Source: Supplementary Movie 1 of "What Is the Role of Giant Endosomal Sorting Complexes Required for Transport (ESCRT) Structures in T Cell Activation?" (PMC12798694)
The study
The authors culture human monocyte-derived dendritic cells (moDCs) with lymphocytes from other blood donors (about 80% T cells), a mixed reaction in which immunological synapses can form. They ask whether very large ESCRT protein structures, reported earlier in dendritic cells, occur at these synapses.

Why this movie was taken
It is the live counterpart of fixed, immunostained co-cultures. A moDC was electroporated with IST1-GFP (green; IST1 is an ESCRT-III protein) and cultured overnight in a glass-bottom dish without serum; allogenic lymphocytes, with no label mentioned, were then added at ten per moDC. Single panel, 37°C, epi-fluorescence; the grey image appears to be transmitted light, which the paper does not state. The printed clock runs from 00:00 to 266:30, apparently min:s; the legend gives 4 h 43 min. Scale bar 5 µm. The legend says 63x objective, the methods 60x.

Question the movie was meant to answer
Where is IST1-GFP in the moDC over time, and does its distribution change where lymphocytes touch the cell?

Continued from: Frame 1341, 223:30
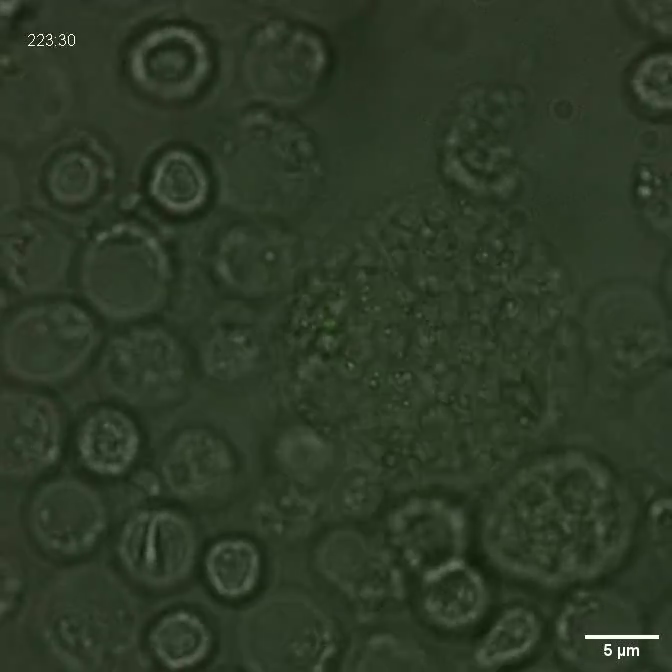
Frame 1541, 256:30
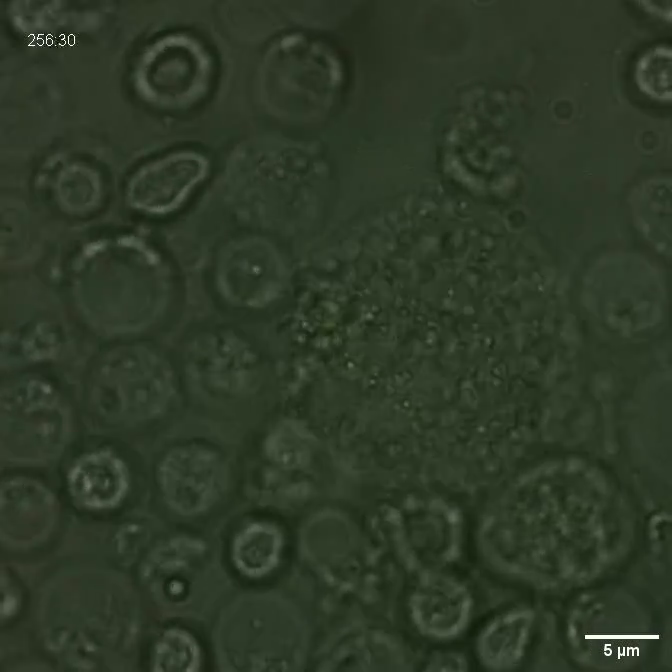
The culture is still losing cells while the dendritic remnant barely changes. Its rod-like IST1-GFP spot stays at the left flank but fades to less than half its excess over the rest of the remnant; no lymphocyte contact gains IST1. Protein that persists more than an hour after lysis is probably insoluble or tightly bound, so continuing ESCRT-III repair is unlikely, although an assembly formed earlier remains possible. The slow fading may be bleaching or gradual release.

The needle-bearing cell stays round as its needle turns, then bursts between 252:30 and 253:00, leaving a crescent of debris. The needle outlasts the cell's outline and only then shortens, over about three minutes, to a bright point by 256:30. A needle released from inside and tilting until seen end-on would look like this, as would one that dissolves. The clear spherical cell enlarges by about 0.5 µm (doubtful bar) until about 250:00, consistent with slow continued swelling.

The motile lymphocyte remains active, drawing out a tail toward one neighbour, then toward another, before becoming a tail-less oval. Because it hardly advances, this is repeated repolarisation rather than directed migration.

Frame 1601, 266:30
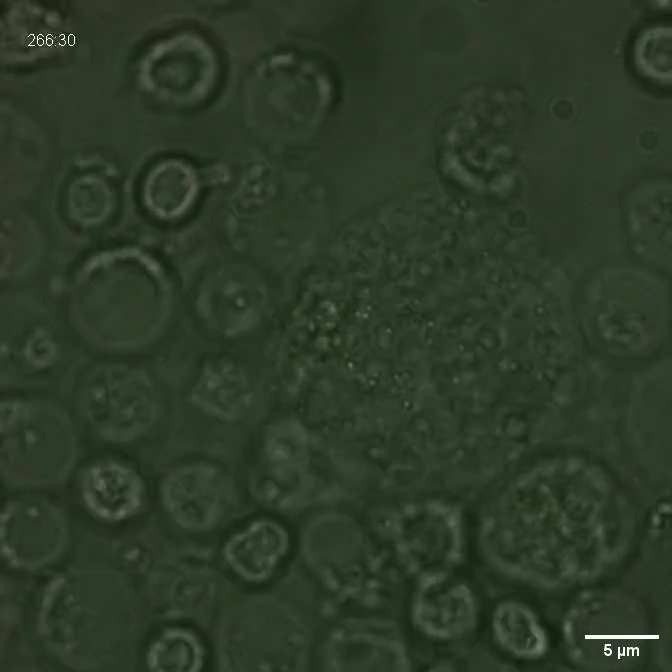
The dendritic remnant is still slowly disintegrating, with no sign of recovery. Its fine granules give way to fewer, ring-like bodies by 266:30, consistent with swelling organelles or vesiculating membranes, though a slight focus change may soften the rest. The rod-like IST1-GFP spot is very faint but still detectable at the left flank and does not grow, supporting trapped or insoluble protein over active ESCRT-III assembly.

Nearby lymphocytes remain active. The motile one sharpens into a spindle by 260:00, then rounds by 261:30 and keeps a knobbed, uropod-like tail through 266:30, directed toward a pale, disintegrating neighbour whose granules gather into a clump; contact or pulling is possible but unproven. Two lymphocytes below also keep changing shape. The clear spherical cell has stopped enlarging visibly, perhaps near osmotic balance.

Across the movie, IST1-GFP formed two separate foci. The first had gone by 19:30; the second appeared near 78:00, became a rod and outlasted the cell that made it. Neither formed clearly at a lymphocyte contact. One overexpressing, ultimately lysed cell without a proven stable synapse cannot exclude such recruitment.

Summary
A monocyte-derived dendritic cell presents antigen to lymphocytes, and IST1, an ESCRT-III subunit, can assemble on its endosomes or damaged membranes. At 00:00 the cell is spread, with IST1-GFP diffuse in the cytoplasm, in perinuclear puncta and in one compact focus. Lymphocytes crowd around it by 19:30, while that focus fades. From the first 20 minutes to about 67:30 the organelle-rich body contracts and shifts nearly 8 µm (doubtful bar) within a still-spread cell, then drifts back from about 132:00. A second focus appears in thin cytoplasm at about 78:00, brightens until about 96:30, becomes a rod by 101:30 and fades, but stays at its site. The whole scene jumps between 166:30 and 167:00, probably because time was skipped. Between 183:00 and 185:30 the body opens and the cell balloons. Diffuse IST1-GFP then drops steeply from 187:30 to 189:30 and is almost gone by 195:30, most likely through lysis. The rod-like IST1-GFP spot, most likely the second focus, persists in the remnant, fading until 266:30. Many lymphocytes stay mobile and change shape, while some neighbours swell or burst, the first clearly at 57:30.

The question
The movie answers partly. Where IST1-GFP is can be followed well: diffuse and perinuclear at 00:00, concentrated in the rounded body plus one separate focus at 91:30, still in the body at 166:30, mostly lost at 195:30, and a small residual spot at the old focus site to 266:30. I saw no clear gathering of IST1-GFP where lymphocytes lay at the cell, including the granular cell that stayed close until about 166:30. The first focus preceded visible contact. The second began before a pale granular cell reached it near 83:00 and kept growing after that cell withdrew, so a link is unproven. Overlap in epi-fluorescence does not establish contact, no stable synapse is shown, and one overexpressing cell that apparently lysed cannot exclude recruitment.

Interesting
First, the second IST1 focus grew in place over about 18 minutes, lost two-thirds of its signal within five minutes as it became a rod, and survived at the same site after the soluble pool leaked out. It could be an endosome drawn into an IST1-coated tubule, a stable ESCRT-III assembly on the adherent membrane, or an aggregate. I am fairly confident that it is anchored and not soluble, not of its nature. Its small neighbour dimmed during the change of shape, so focus may have contributed. Confocal stacks with endosome markers, CHMP4B or VPS4, photobleaching recovery and endogenously tagged IST1 would help.

Second, ballooning preceded IST1-GFP loss by only a few minutes, with total signal nearly constant until 187:00, suggesting osmotic swelling followed by membrane rupture. I am fairly confident of lysis, not of its cause; neighbours burst too. A membrane-impermeant DNA dye, controls without lymphocytes or with less light, and blocking perforin or gasdermin D would test it.

Third, a rigid-looking rod seen with a cell below from about 07:00, probably the same one, later turned within a round cell's outline (189:30) and outlasted that cell's collapse at 253:00. It could be an intracellular crystal, perhaps a Charcot-Leyden crystal, made of the eosinophil protein galectin-10 (PMC9599181), if eosinophils contaminated the lymphocytes. I have low confidence in its identity; polarised light and galectin-10 staining would test it.

